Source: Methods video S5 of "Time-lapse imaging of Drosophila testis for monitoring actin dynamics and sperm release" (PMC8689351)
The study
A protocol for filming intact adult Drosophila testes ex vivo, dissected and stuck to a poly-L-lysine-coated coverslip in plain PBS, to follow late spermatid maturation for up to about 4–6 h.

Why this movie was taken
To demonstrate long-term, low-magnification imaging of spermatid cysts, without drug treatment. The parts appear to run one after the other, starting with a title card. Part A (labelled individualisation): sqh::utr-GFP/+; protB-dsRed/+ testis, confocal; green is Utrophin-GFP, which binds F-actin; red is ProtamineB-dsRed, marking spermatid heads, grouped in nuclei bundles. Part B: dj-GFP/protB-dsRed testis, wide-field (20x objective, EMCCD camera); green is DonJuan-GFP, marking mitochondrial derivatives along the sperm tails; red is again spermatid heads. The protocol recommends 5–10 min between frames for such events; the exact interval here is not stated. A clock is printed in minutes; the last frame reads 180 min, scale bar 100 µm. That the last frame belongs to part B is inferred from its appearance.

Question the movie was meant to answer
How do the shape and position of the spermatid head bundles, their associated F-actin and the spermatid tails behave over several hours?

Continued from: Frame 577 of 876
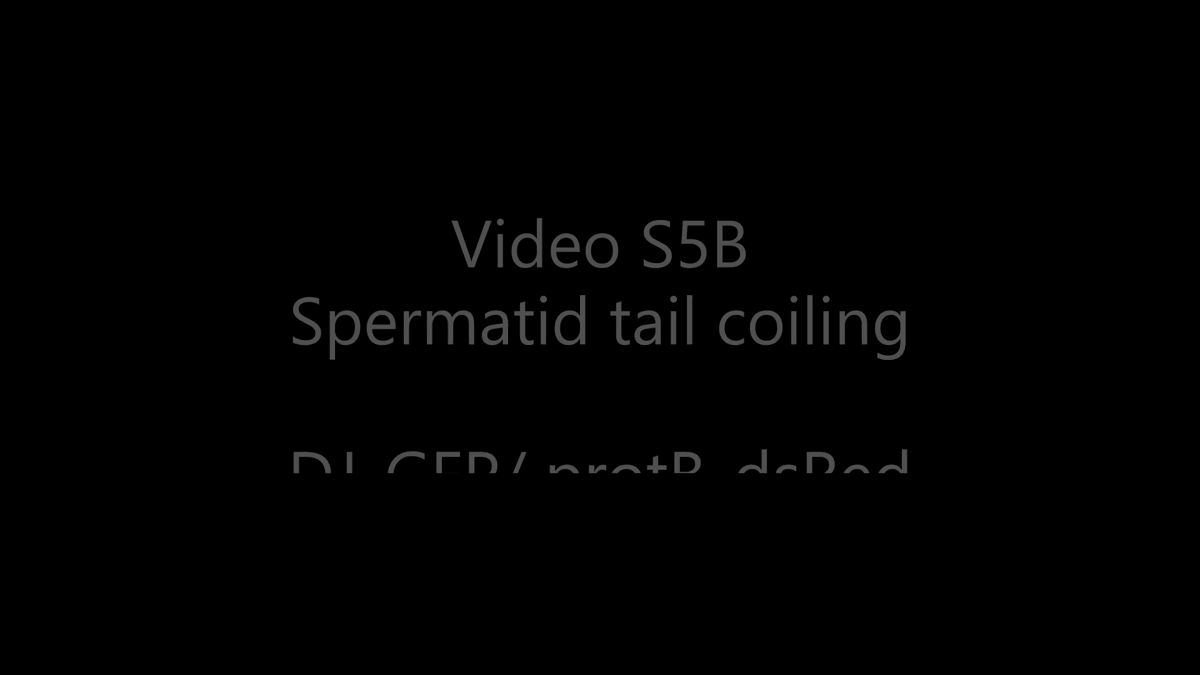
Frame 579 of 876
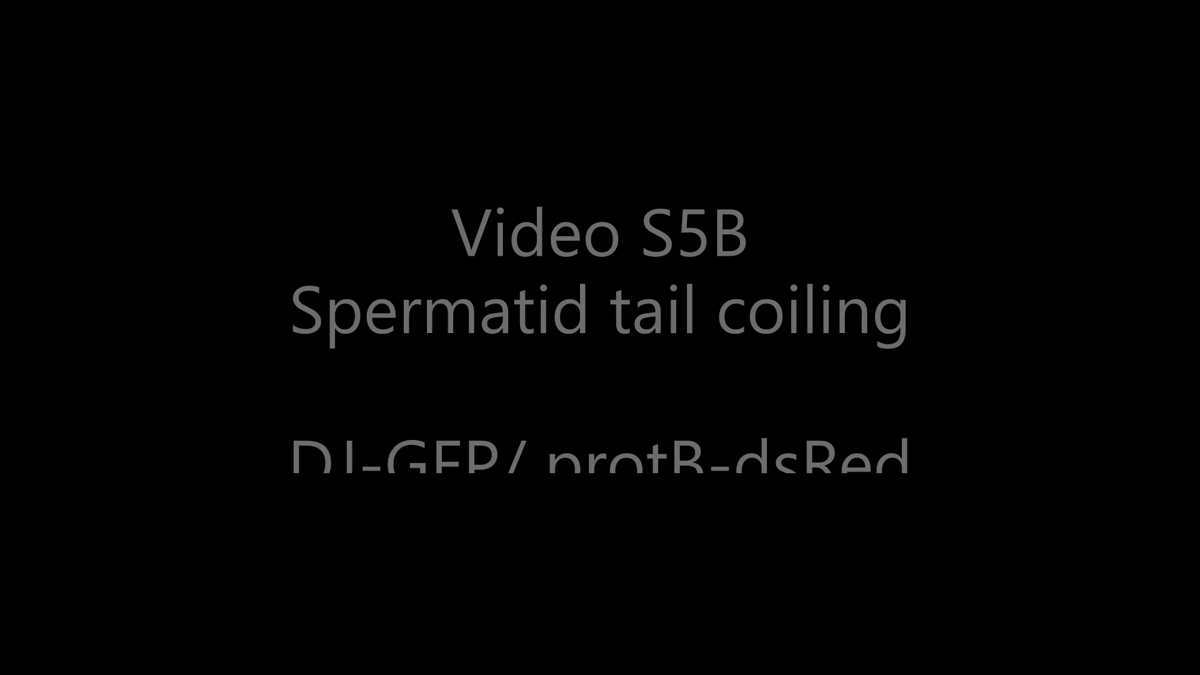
The second testis is still out of view and only its title has become more legible, so no biological time has passed and the starting stage of its cysts remains unknown.

One point bears on reading the tails when they appear. The mitochondrial derivatives run along nearly the whole flagellum, so DonJuan-GFP should trace a cyst's path, but 64 tails lie bundled together and neighbouring cysts run in parallel, so individual sperm will probably not be resolved. Wide-field imaging also adds light from tails above and below focus, so a brightening near the testis base could mean either tails packing into a coil or a loop rising into focus. The stronger evidence for coiling would be a traceable bend or loop that tightens over successive times while its ProtamineB-dsRed heads hold their position.

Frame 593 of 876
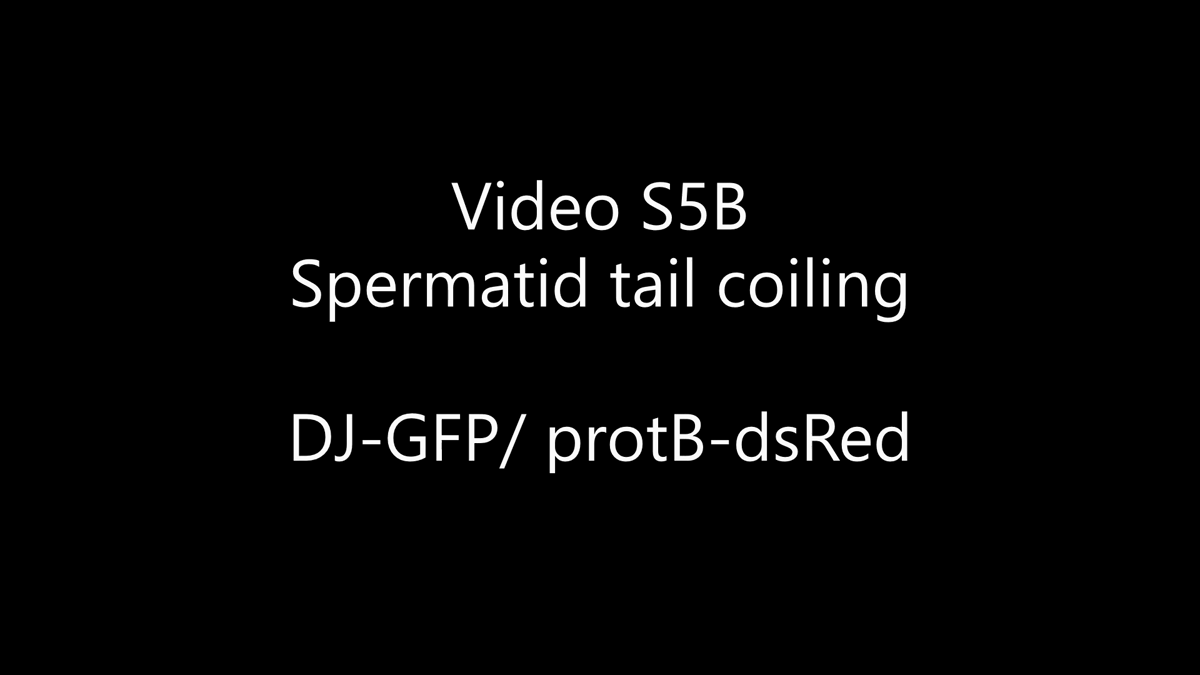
The spermatid cysts of the second testis are still out of view. Only the title has become fully legible, so no biological time has passed and their stage at the start remains open.

Tail length gives one useful expectation. To draw a tail of nearly 2 mm completely to the testis base within the 180 min shown on the final clock, a cyst would have to take in about 10 µm of tail each minute on average. Slower winding would leave only part of the process in view, so cysts caught at different stages may have to stand in for the full sequence. Part A's tissue also drifted by tens of micrometres, so a modest basal shift of DonJuan-GFP would not be enough to show coiling. The tails would need to move much farther than their own ProtamineB-dsRed heads.

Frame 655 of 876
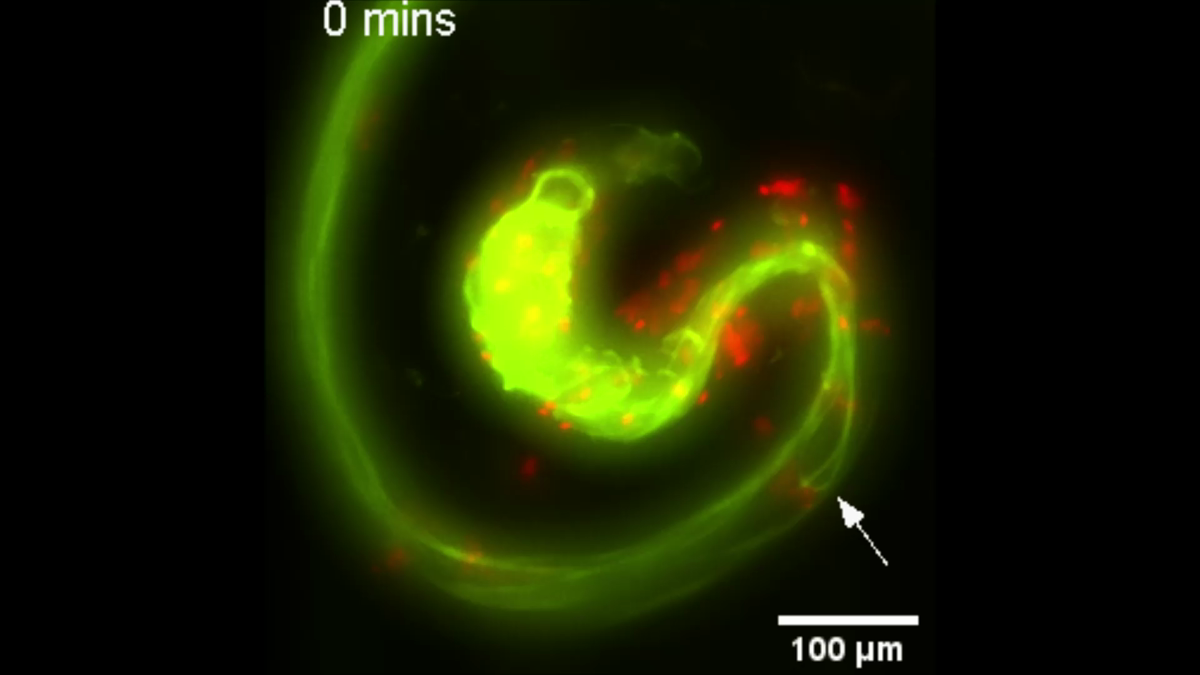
The second testis begins with sperm tails spread along most of its length, from long bundles in the outer turn to a densely packed mass at the inner end. DonJuan-GFP is far brighter in that mass, which is probably the seminal vesicle filled with released sperm, though a basal testis packed with coiled tails could look similar. Curled strands beside it are the best candidates for tails already winding up.

The arrow marks fine strands that bend back into a narrow loop, probably the trailing tail end of a partly withdrawn cyst. If it is moving basally, it has about 400 µm of tube left to travel, so its coiling could finish within 180 min, unlike the full 2 mm withdrawal I considered earlier.

ProtamineB-dsRed clusters flank the curve leading to the packed mass, fitting heads gathered near the base, although some scattered spots may be sheath autofluorescence. At 0 min, neither movement nor its direction can be judged.

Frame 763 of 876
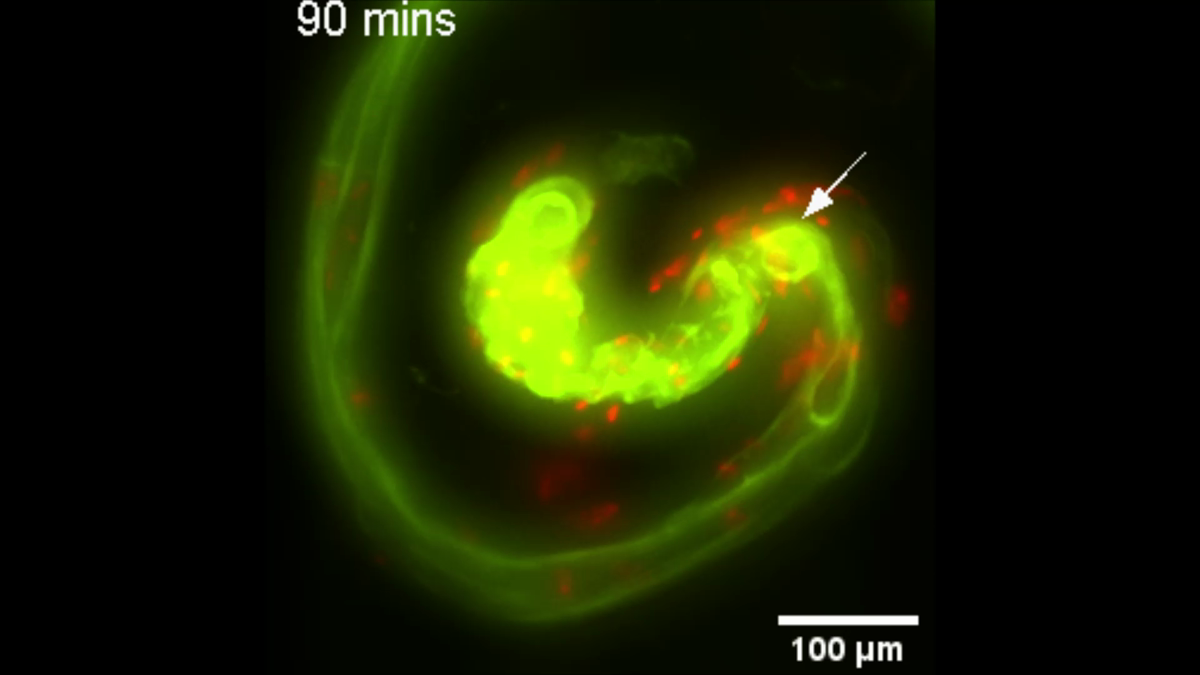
The marked cyst winds its tails into a coil, and most of its travel comes early. Its DonJuan-GFP tail end stays put for about 5 min, then runs roughly 100 µm baseward by 15 min, about 10 µm/min. It slows to about 2 µm/min around the bend by 30 min, then curls into a hook. By 75 min the hook has closed into a ring about 40 µm wide, and by 90 min it is a bright, filled ball. Coiling explains this better than drift, because the ProtamineB-dsRed clusters nearby shift far less, though none can be assigned to this cyst with certainty. Fast withdrawal followed by curling probably means the tails bend and pack once their basal path is held up.

A neighbouring cyst's tail loop rounds up but stays put or slips slightly tailward, so cysts wind independently. The neck toward the packed mass thickens with convoluted tails.

I expected about 400 µm of travel; the coil instead formed at the bend, after about 170 µm net.

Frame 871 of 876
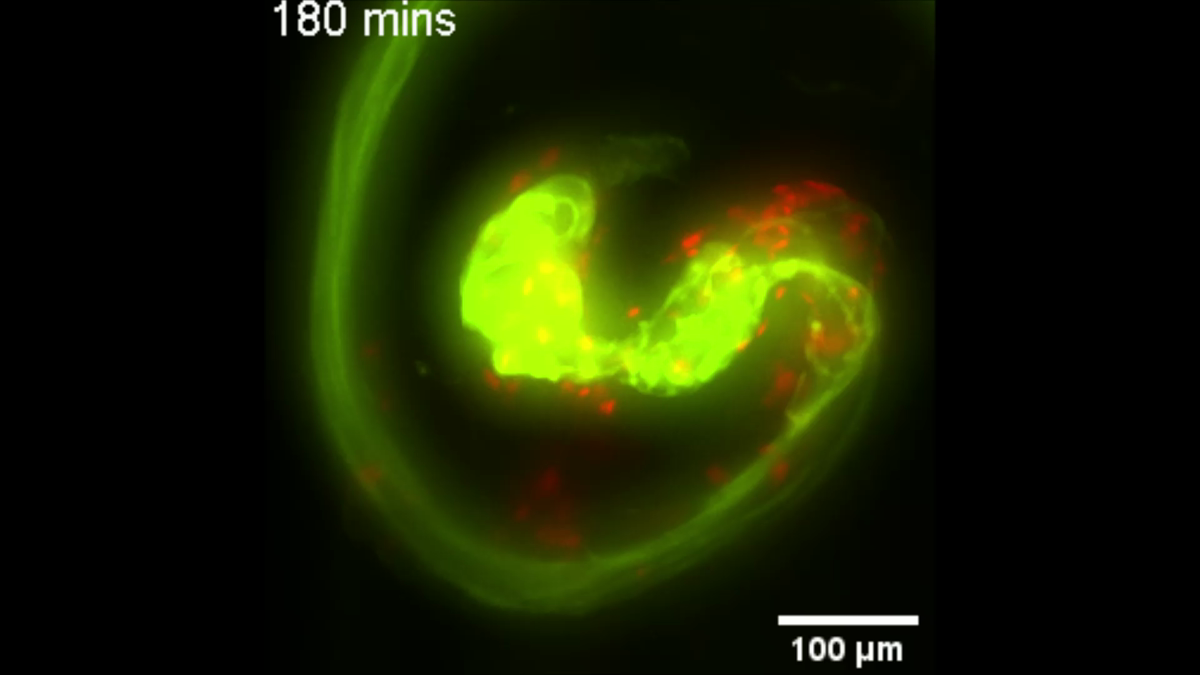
The marked cyst's coil keeps moving past the bend. By 105 min it flattens against the tail mass just basal to it, and by 120 min it has joined that mass, after roughly another 40 µm of travel (about 1.4 µm/min). It can no longer be told apart from neighbouring coils, so I was wrong to treat the bend as its endpoint. The ProtamineB-dsRed clusters around the bend stay near it, which argues against drift of the whole region.

From 120 min the movement slows: the DonJuan-GFP tails fill a compact swelling, while the neck toward the presumed seminal vesicle narrows. Sheath-muscle contraction or onward passage of tails could each narrow it, but this frame rate shows no sperm crossing, so release is not demonstrated.

The neighbouring loop crumples into beaded, kinked strands without reaching the swelling, perhaps stalled or damaged late in PBS. Most outer-turn tails remain extended, so only some cysts coil within 180 min.

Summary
*Drosophila* spermatids mature in cysts of 64. From earlier work, F-actin cones assemble on the condensed nuclei and travel down the tails, separating the cells, and the individualised tails then coil at the testis base.

In part A, several late stages lay side by side at 0 min. Loose ProtamineB-dsRed bundles gathered Utrophin-GFP into combs just tailward of the heads by 180 min. Cysts slid tens of micrometres, often in different directions. One mature head bundle slipped from its actin coat and vanished by 100 min, possibly sperm release. The marked cyst packed its heads tightly, and the gap to its actin grew from about 10 to 27 µm by 390 min, lately because the heads moved baseward. No followed cyst was seen to complete individualisation, perhaps because cones were still assembling or had stalled in PBS.

In part B, a marked DonJuan-GFP tail end ran about 100 µm baseward in the first 15 min, curled into a ball by 90 min and merged with the basal tail mass by 120 min. Most outer tails remained extended at 180 min.

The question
The movie answers this partly. Head bundles tighten, turn and move over hours, while F-actin in several cysts stays close behind them as a comb or block (frames 91, 307 and 559). One upper comb drew about 35 µm from the nearest bright heads by 160 min, but the gap later narrowed, so cone departure and one cyst sliding past another both remain possible. Full cone travel is not shown, and the marked actin block may belong to a neighbouring cyst. Some F-actin bands dim or disappear, but focus changes limit that reading.

Tail coiling is clearer: one tail end moves, curls and joins the basal mass while nearby head clusters shift much less (frames 655, 763 and 871). Heads cannot be matched with certainty to that cyst, and part B does not show sperm release.

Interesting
1. A thin Utrophin-GFP strand grows from the basal end of the marked heads, short at about 300 min and some 25 µm long by 345 min, and remains as they move. It could be a head cyst cell process guiding or pulling them. The strand is clear, but its identity and role are guesses. A cyst-cell membrane marker and laser cutting would test both.

2. Coiling is uneven: fast withdrawal, curling at the bend, then slower passage, while a neighbouring loop crumples nearby. Each cyst may control its own winding, with the bend acting as an obstacle. I am fairly sure of the sequence in one cyst, not of its cause. Filming more cysts, including ones with immotile axonemes or altered cyst-cell actin, would help.

3. In part A a tight head bundle emerges from its actin coat from about 65 min, thins to a thread at 95 min and is gone by 100 min, and another coat without clear heads breaks into actin rings. This resembles heads retracting from the head cyst cell at release, and spent coats might contribute to the actin-ringed vesicles seen later. I have moderate confidence in the exit and low confidence in the link; focus loss and PBS stress are alternatives. Cyst-cell and tail markers with faster z-stacks would distinguish them.

